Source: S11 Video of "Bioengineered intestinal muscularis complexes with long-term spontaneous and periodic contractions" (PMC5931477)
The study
The authors develop a serum-free medium for cells isolated from the muscle layers of mouse and human intestine, and use drugs to test which cell types take part in the cultures' activity. Freshly isolated muscle strips serve as the native-tissue comparison.

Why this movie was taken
Niflumic acid blocks Anoctamin 1, a calcium-activated chloride channel essential to the pacemaker activity of interstitial cells of Cajal. Here it is applied at 300 µM to a non-GFP mouse intestinal muscle strip, kept beforehand for 6 h in DMEM at 37°C. There is no fluorescent marker; the image is greyscale transmitted light (phase contrast per the methods). Single panel, two parts in sequence: before (00:00–00:45, labelled) and after (00:45–01:30) the drug, each at real-time speed. The methods give a 15 min drug incubation at 37°C for cultured cells, presumably also used here, so the parts are not continuous. The caption says both show the same strip, though position and orientation differ. Magnification 40x, no scale bar, filmed at 22–25°C.

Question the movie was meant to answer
How does the strip move, if at all, before and after niflumic acid, and does anything differ between the two parts?

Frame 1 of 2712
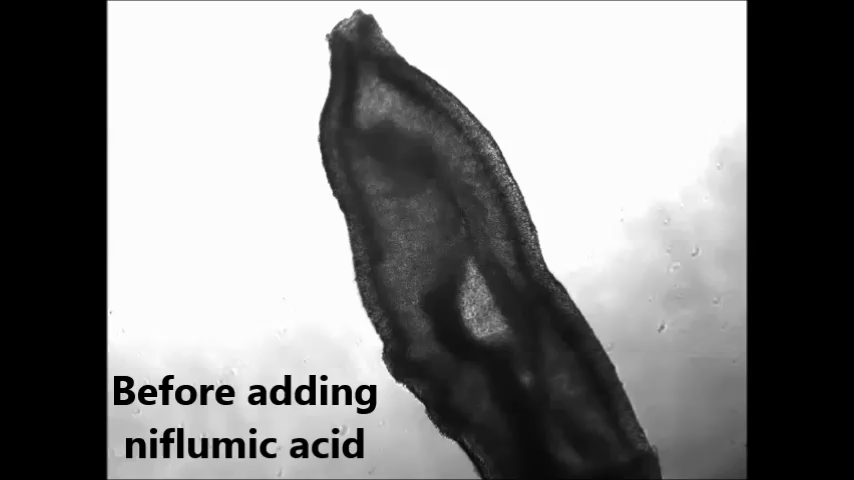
This is a piece of the mouse gut's own motor: a muscularis strip, in which circular and longitudinal smooth muscle sheets enclose the myenteric plexus of enteric neurons and glia, with interstitial cells of Cajal (ICC) networked between them. In intact intestine, ICC release calcium from internal stores, which opens Anoctamin 1; chloride leaves, the ICC depolarise, and the resulting slow waves pass through gap junctions into smooth muscle. There they open L-type calcium channels, and calcium entry drives rhythmic contraction, which neurons adjust but need not start. Niflumic acid will test whether this strip's movement depends on that chloride current, although it is not perfectly selective and can also affect other channels, including those in the muscle itself.

Before the drug, the strip is an intact, coherent sheet after 6 h in DMEM, with a smooth continuous margin and no obvious fraying or disintegration. Dark bands running along its length and across it mark where more tissue blocks the light, probably where the muscle has curled or folded under its own tone; the pale window is a thinner region. Individual ICC, neurons and muscle cells cannot be told apart. A single frame cannot show whether the muscle is contracted or relaxed, and at 22–25°C any pacemaker rhythm should run slower than in the body.

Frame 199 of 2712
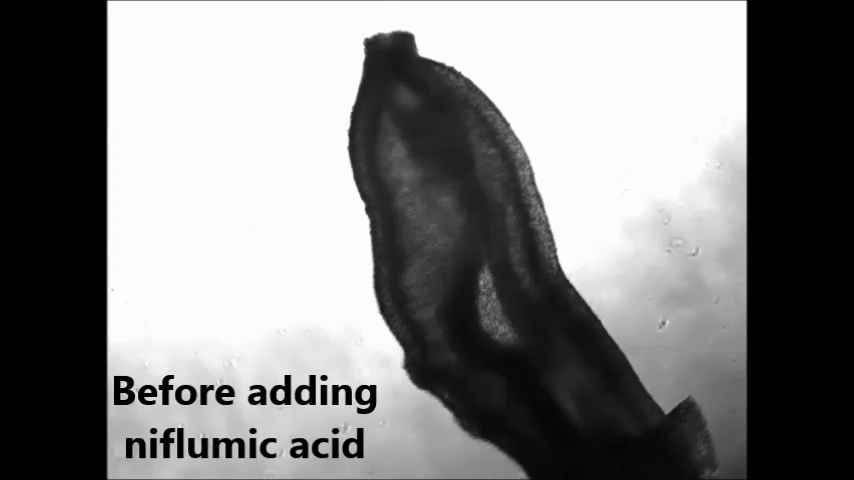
The strip's smooth muscle is active before the drug, without an applied stimulus. Over about 6.6 s the strip moves twice while debris beside it stays put, so the tissue is moving rather than the stage. In the first 2 s the upper body swings sideways, the tip moves outward and a flap swings into view at the other end, probably the strip re-extending after activity that began before the recording. The outline then changes little until about 5 s, though the internal folds go on rearranging. In the last second or so the thin window narrows, the free tip pulls back and the body darkens. The distance from tip to flap ends shorter, which fits active shortening, though tilting out of focus could contribute.

Folds that regroup while the outline is quiet suggest that muscle cells within a region shorten together, probably coupled by gap junctions, while regions differ in timing. Calcium entry through L-type channels probably drives this, but ICC pacing, neural input and the muscle's own excitability cannot yet be separated. One such contraction does not establish a rhythm.

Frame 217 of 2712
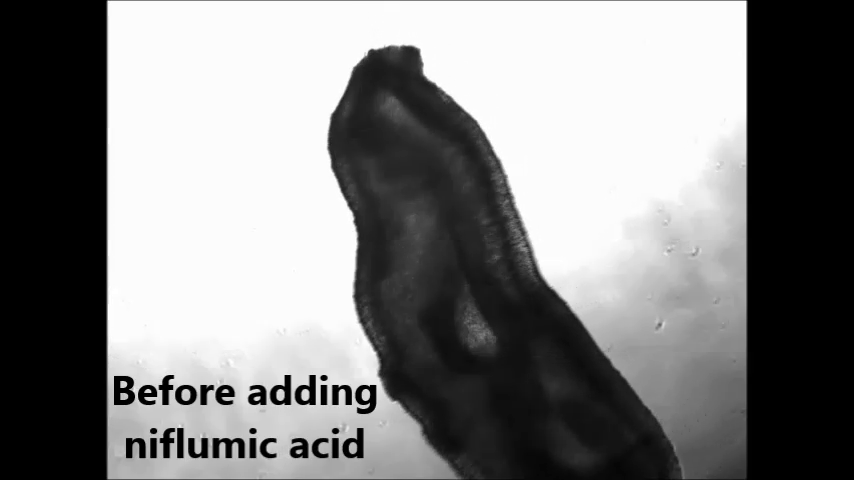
The muscle continues the contraction that began in the last note, and over about 0.6 s it speeds up: movement is slight for the first 0.2 s, then the strip bends sideways and draws its tip down toward the body. The narrow neck at the tip merges into a blunter end, the thin window shortens, and the flap at the other end drops from view, while nearby debris stays in place. Neck, body and flap change almost together, so the muscle now seems to act more as a unit than in the staggered phase before.

Fine cross-striations sharpen along one thin margin. They are probably muscle bundles or small wrinkles puckering as the edge shortens, although a shift in focus could also reveal them. Bending rather than even shortening suggests unequal tension between the faces or edges of the sheet, or between its two muscle layers. This spread is compatible with gap-junction coupling, but does not identify what triggered it.

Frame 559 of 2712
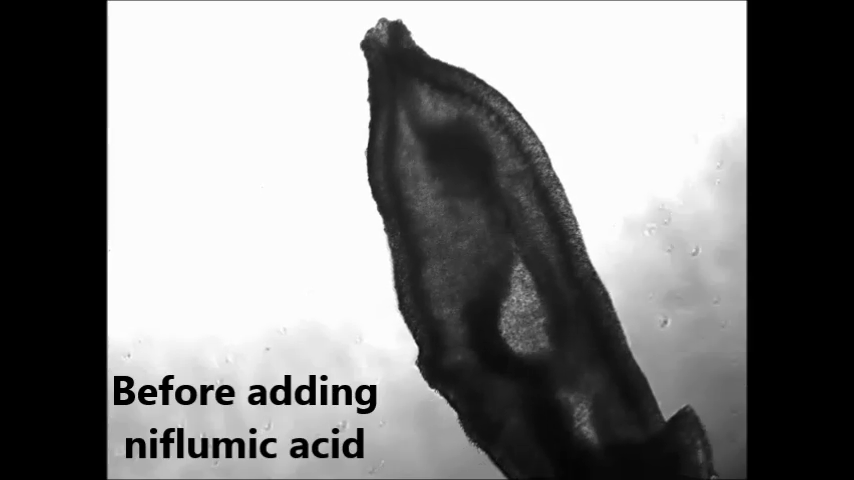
The muscle first completes that contraction, then relaxes, contracts again more weakly and re-extends, all over about 11 s. In the first second the upper body hooks over to one side and the thin window nearly closes. Within roughly 4 s of the start the tip has narrowed back into a neck and moved outward. By about 6 s the window is small again and the tip is blunt, and over the next second or so the tip draws back toward the body, though less than in the first contraction. The strip then straightens, the window reopens wider than before, and the flap at the other end reappears.

This reversibility strengthens the case for active shortening and relaxation rather than passive settling. Relaxation probably follows closure of L-type channels and removal of calcium from the muscle cytoplasm, while the second shortening suggests a weaker or more local activation. A dark fold near the tip persists and becomes more compact even as the strip lengthens, so some regions probably keep tension while others let go. Repeated activity would fit slow-wave pacing by ICC, but two contractions of unequal strength do not establish a regular rhythm or its source.

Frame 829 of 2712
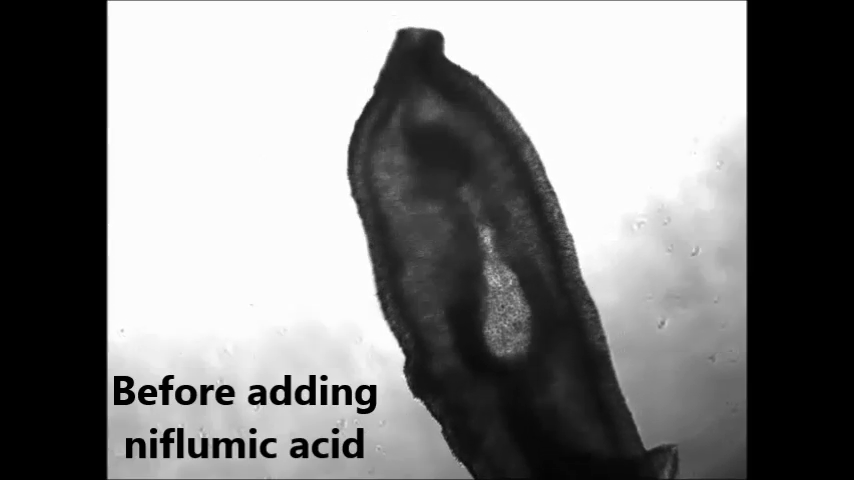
The muscle stays extended for most of these 9 s while local activity continues inside it, and a larger movement begins only at the very end. During the quiet phase the tip keeps its narrow neck, but within about 3 s the dark fold spreads toward the tip and then gathers into a compact mass nearer one margin. The main thin window lengthens into a slit, shortens, lengthens again about 3.5 s later, shortens once more, and is lengthening again as the interval ends. Small groups of muscle cells are probably changing tension in a repeating cycle without recruiting the whole strip. That timing resembles other strips in this study, filmed at the same temperature, which contract about every 3 s, so this strip may keep a local pacemaker rhythm between its large movements. Two full cycles are too few to prove it.

In the last second or so the smaller thin region near the flap closes and the flap moves out of view and back. Then, within a few tenths of a second, the tip becomes dark and blunt and one margin bulges. This is mainly bending, probably the start of another contraction with unequal tension across the sheet; tilting could explain part of the blunter tip.

The longer pause before this movement suggests that large contractions are irregular even if pacing is not. Patchy ICC pacing, neural input or intrinsic muscle excitability could each produce that pattern.

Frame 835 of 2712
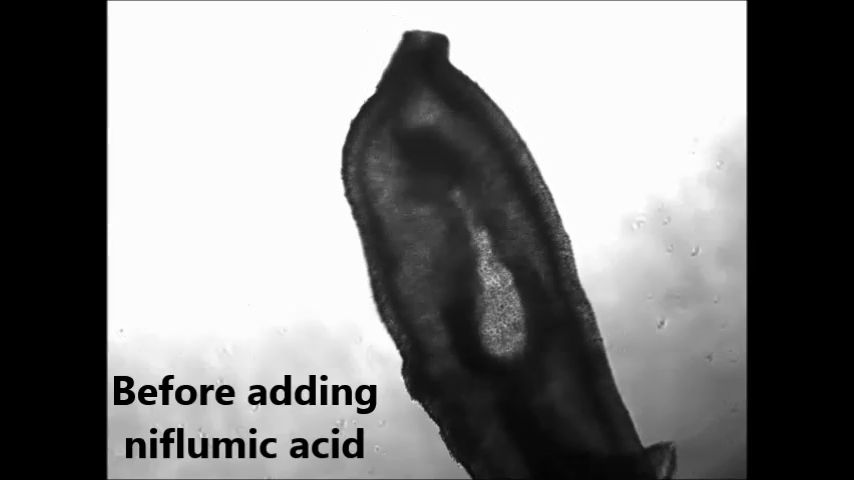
The contraction that was just starting now gathers pace, with smooth muscle tension building unevenly across the strip. In about 0.2 s the upper body bows to one side while the neck at the tip leans the other way and draws slightly toward the body, sharpening the bend at the shoulder between them. Nearby debris stays still, and the opposed movements rule out simple drift.

The tip-to-flap distance also falls slightly, so some shortening probably now accompanies the bending, although tilting could produce a change this small. Muscle on the inner side of the bend is probably pulling harder than the opposite margin. The dark fold and thin window are carried along largely intact, so the body is displaced more than it is refolded. Such a fast, joint movement fits electrically coupled muscle, but does not show whether ICC, neurons or the muscle itself triggered it.

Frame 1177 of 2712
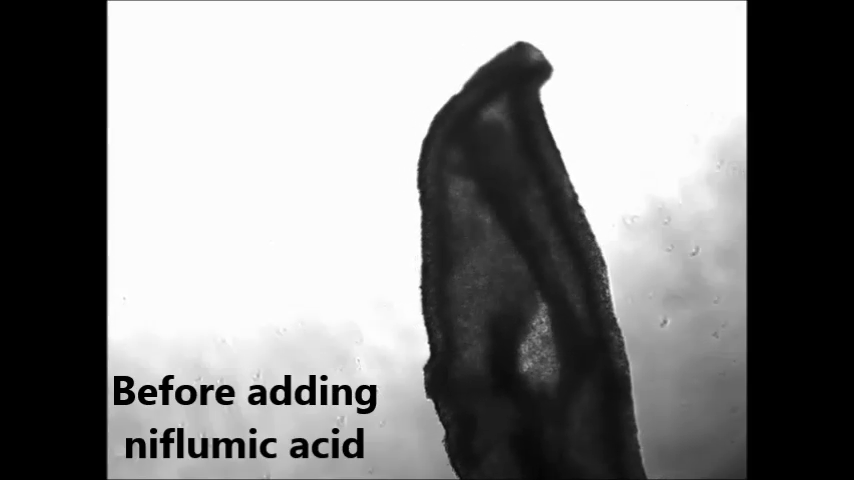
The muscle completes a strong contraction in two stages, relaxes, and contracts again, all within about 11 s. In the first stage the tip leans over and draws in with its neck intact, deepest about 1 s after the interval begins, and then partly straightens. Within the next 2 s the upper body hooks the opposite way, the tip merges into a blunt end and the thin window almost closes. The window is reopening by about 6 s. By 7.5–9.5 s the neck and lower flap are back and the strip stands extended, much as it did before the contraction.

In the last 1–2 s the flap leaves view, the tip tucks toward one margin and the shoulder flattens into a slope. This bend is opposite to the hook but on the same side as the first-stage lean. Tension has therefore probably shifted between muscle on the two sides, or between the two layers, within one contraction as well as from one to the next, though twisting could contribute.

Recovery between contractions argues against tissue run-down. The larger movements still come at unequal gaps, which fits shifting or patchy pacing by ICC, but neural or muscle-driven activity remains possible.

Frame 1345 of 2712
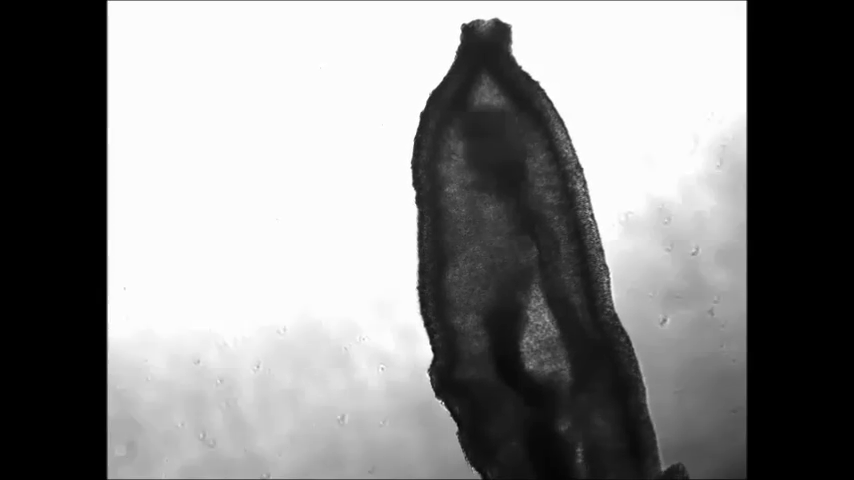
The muscle finishes the tucked contraction, lets it go and returns to its extended state. The tip tucks a little further for about half a second; then over about 2–3 s it untucks, the narrow neck reappears and the sloping shoulder rounds out. During the remaining 3 s or so the outline barely moves, although the dark fold gathers into a compact mass below the tip and the lower flap comes back into view. Release across the upper strip probably reflects calcium removal after muscle excitation ends, while the fold suggests lingering local tension or simple refolding.

The label has gone, but the same pose and debris show this is still the pre-drug recording. Over about 45 s the strip has made roughly four larger movements at unequal intervals. Intact mouse small intestine contracts far faster, about every 1.2–1.5 s [PMC4740389]. Cooling alone is an incomplete explanation, because another strip in this study, filmed at the same temperature, contracts about every 3 s. Many slow waves may instead fail to recruit the whole strip. Because pauses of several seconds already occur, only stillness lasting longer would suggest inhibition by niflumic acid.

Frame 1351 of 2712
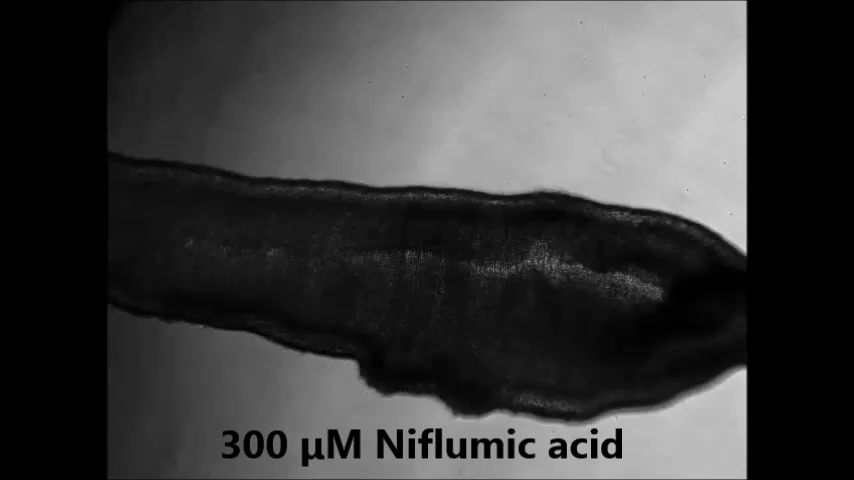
The strip is now in 300 µM niflumic acid, probably after about 15 min of incubation. The new pose and orientation follow a cut between recordings, so they are not a response to the drug.

If the block works, ICC may still release calcium from their stores, but less chloride should leave through Anoctamin 1. Their depolarisation should weaken, and fewer slow waves should reach the threshold for L-type calcium channels in the muscle. At this dose niflumic acid could also act on the muscle's own channels, so stillness alone would not single out ICC.

The tissue remains a coherent sheet with an intact margin, so nothing suggests gross damage. Fine cross-striations in the body probably mark muscle bundles or wrinkles. The darker tissue cannot be read as contraction because the illumination is also dimmer. The tapered end runs out of view, so tip retraction, a clear sign of contraction before, may be harder to see. These first moments show no clear movement, but they are far shorter than the pre-drug pauses.

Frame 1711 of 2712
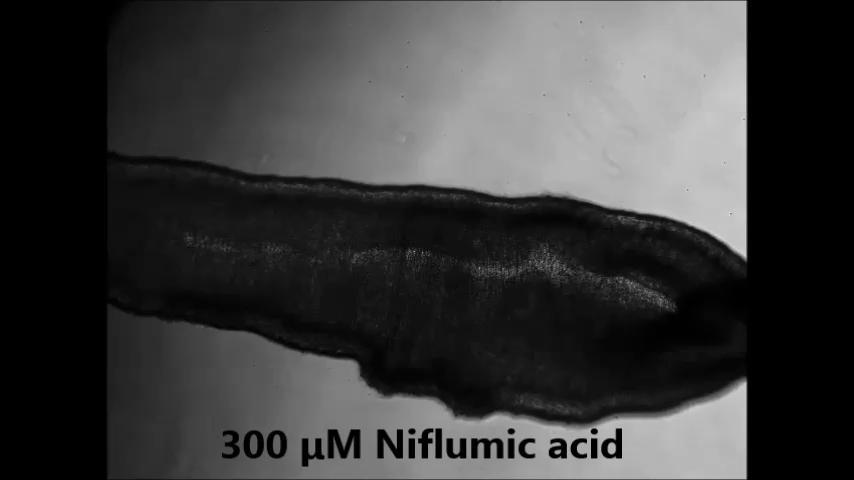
The muscle makes no large contraction during these 12 s in niflumic acid, but it does give one brief flick. About 2.5 s in, over less than 1 s, the body's margin opposite the lobes shifts outward by about 6% of the strip's width, while the tapered end swings toward the lobed margin and the body widens by about 3%. Roughly half of the body's shift is undone within the next second; the tapered end mostly stays where it swung. The lobes and debris stay put, so the stage did not move. A weak, local contraction would widen a shortening strip in this way, so some excitability may persist; a slip against the dish or a jolt to the bath could look similar. The flick is only a small fraction of the sweeping movements before the drug.

For the remaining 8 s or so only a slow creep continues, mainly of the tapered end in the same direction, as if residual tone were fading or the strip were uncurling. That stillness only matches the longest pre-drug pause, but the fold and thin band also hold their arrangement, whereas before the drug they kept regrouping. This begins to favour inhibition.

Reduced chloride current through Anoctamin 1 could leave most muscle below the threshold for L-type calcium entry. Direct effects on muscle, cooling, or fatigue after longer handling could look the same, and movement beyond the view would be missed.

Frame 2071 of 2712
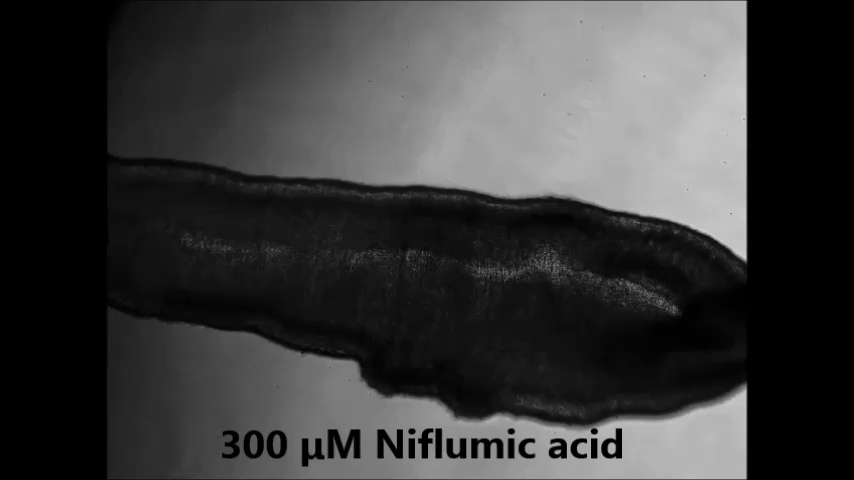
The muscle makes no contraction in these 12 s, so about 20 s have passed since its brief flick, well over twice the longest pre-drug pause. Over a similar span before the drug the strip made about two large movements, each lasting seconds, so a gap in pacing is now a less likely explanation and inhibition a stronger one.

Local activity is missing too. Before the drug, folds and the thin window kept changing even while the outline was quiet; now the fold, thin band and lobes keep their arrangement. The tapered end creeps on more slowly, and near the end of the interval the body's margins shift by about half a percent of the strip's width and partly return, too little to call a contraction.

If blocking Anoctamin 1 had only disrupted coordination between ICC, patchy contractions might have persisted. Their absence suggests either widespread loss of ICC drive or a direct effect on muscle: in other smooth muscles niflumic acid opens large-conductance potassium channels at about this dose [PMC12530847], which would also oppose L-type calcium entry. The intact margin argues against gross damage, but without washout or a vehicle control, fatigue remains possible.

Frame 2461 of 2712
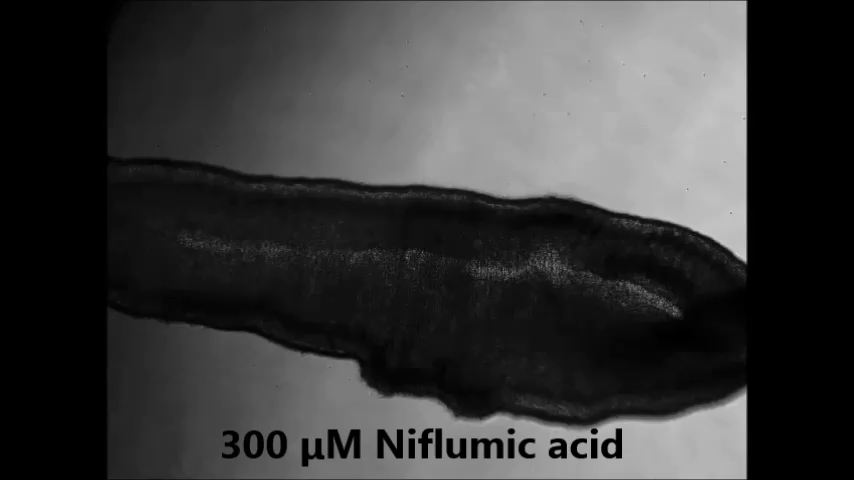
The muscle remains quiet for another 13 s, so about 33 s have passed since the brief flick, roughly four times the longest pre-drug pause. Over a similar span before the drug, the strip made about three large movements. Now no bending, shortening or fold regrouping appears. The earlier creep has slowed further, to a barely detectable shift at the tapered end, as expected if residual tone or elastic uncurling is approaching a plateau.

The loss is of phasic activity: muscle cells are no longer visibly cycling between calcium entry and removal. Stillness alone does not show full relaxation, because a steady contraction would also be still, but the slow extension of the band seen earlier makes a drug-induced contracture less likely. Weak slow waves that stay below the threshold for L-type calcium channels could also persist unseen. This fits reduced Anoctamin 1 drive from ICC, but direct muscle effects or fatigue still cannot be separated from it.

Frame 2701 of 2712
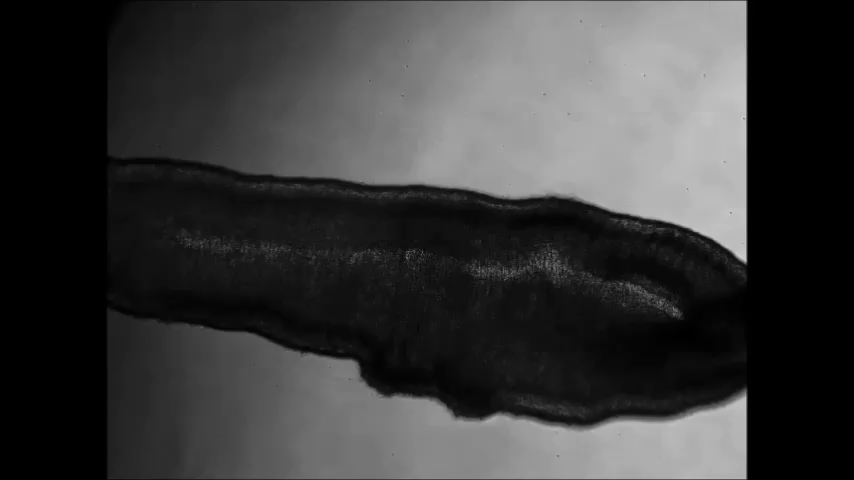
The muscle stays still for the last 8 s: its lobes, thin band and body margins hold their places, and only the tapered end still creeps, by less than 1% of the strip's width. After the one brief flick early in the drug, it has made no contraction for about 41 s, against roughly four larger movements, plus local refolding, in about 45 s before the drug. Pacing that was merely irregular is now an unlikely explanation.

The strip has lost nearly all its visible phasic activity in the drug, as expected if Anoctamin 1 current in ICC normally helps bring the muscle to the threshold for L-type calcium entry. The movie does not show which cell was silenced: slow waves may have stopped or become too small, or the drug may have acted on the muscle directly. Recovery after washout, a vehicle-treated strip, and a contraction to high potassium would test reversibility, fatigue and the muscle's remaining ability to contract. Movement in the part beyond the view also remains untested.

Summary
In intact gut, interstitial cells of Cajal (ICC) release stored calcium, which opens Anoctamin 1. Chloride leaves, the ICC depolarise, and slow waves spread to smooth muscle, where L-type channels admit calcium for contraction. Neurons adjust this activity.

Before the drug, the strip contracted without an applied stimulus. After an early swing at 1–2 s, larger contractions came near 6–8 s, 13–15 s (weaker), 27–33 s (two stages) and 38–40 s, at unequal intervals. In the stronger ones the tip drew in or tucked over and the thin window narrowed; between them the strip extended again and its folds regrouped locally. By 45 s it was extended.

In 300 µM niflumic acid (45–90 s, after a cut), the muscle made no large contraction. It gave one brief flick near 47–49 s, about 6% of the strip's width and partly reversed, and then for about 41 s only crept slowly, with the creep slowing. Its margin stayed intact. Reduced ICC depolarisation probably left the muscle below threshold for L-type calcium entry, but this movie measured neither calcium nor voltage.

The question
The movie answers clearly how the visible strip moved: it bent, shortened and relaxed repeatedly before niflumic acid, and almost stopped in it. Frames 559, 936 and 1177 show the extended and bent states; frames 1711 and 2701 show nearly the same outline 33 s apart. The 41 s of stillness after the flick far exceeds the 7–8 s pre-drug pauses, and the margins then typically moved about a hundredth as far per second as before the drug.

It only partly answers why. The result fits dependence on Anoctamin 1, but niflumic acid also opens potassium channels in other smooth muscles at about this dose [PMC12530847], and fatigue or handling could contribute. Another strip in this study kept moving strongly after being repositioned in 10 µM tetrodotoxin, so handling alone need not stop a strip, but that is not a vehicle control. Here there is one strip and no washout, and the view changes, so movement beyond it could be missed.

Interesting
The bend reversed within the 27–33 s contraction, from a lean at 29 s to a hook the other way at 31 s, and the contraction near 39 s leaned to the first side again. The leading site or muscle layer may shift within and between contractions. I am moderately sure of the reversal, but twisting could contribute. Calcium imaging of both layers from two angles would test this.

While the outline stayed extended at about 20–28 s, the thin window lengthened roughly every 3.5 s. Other strips in the study contract about every 3 s at the same temperature, so local pacing may continue without recruiting the whole strip. Confidence is moderate to low, because there are only about three cycles and passive refolding could look similar. Calcium mapping with gap-junction blockers or tetrodotoxin would help separate coupling from neural input.

The flick in the drug was fast, partly reversible and accompanied by slight widening, while the lobes and debris stayed put. It may be a residual weak contraction, which would mean the block was not complete, but a slip against the dish or a jolt to the bath is possible. Confidence is low. A longer recording, with force measured through drug addition and washout and with vehicle and high-potassium controls, would show whether such flicks recur and how much contractility remains.

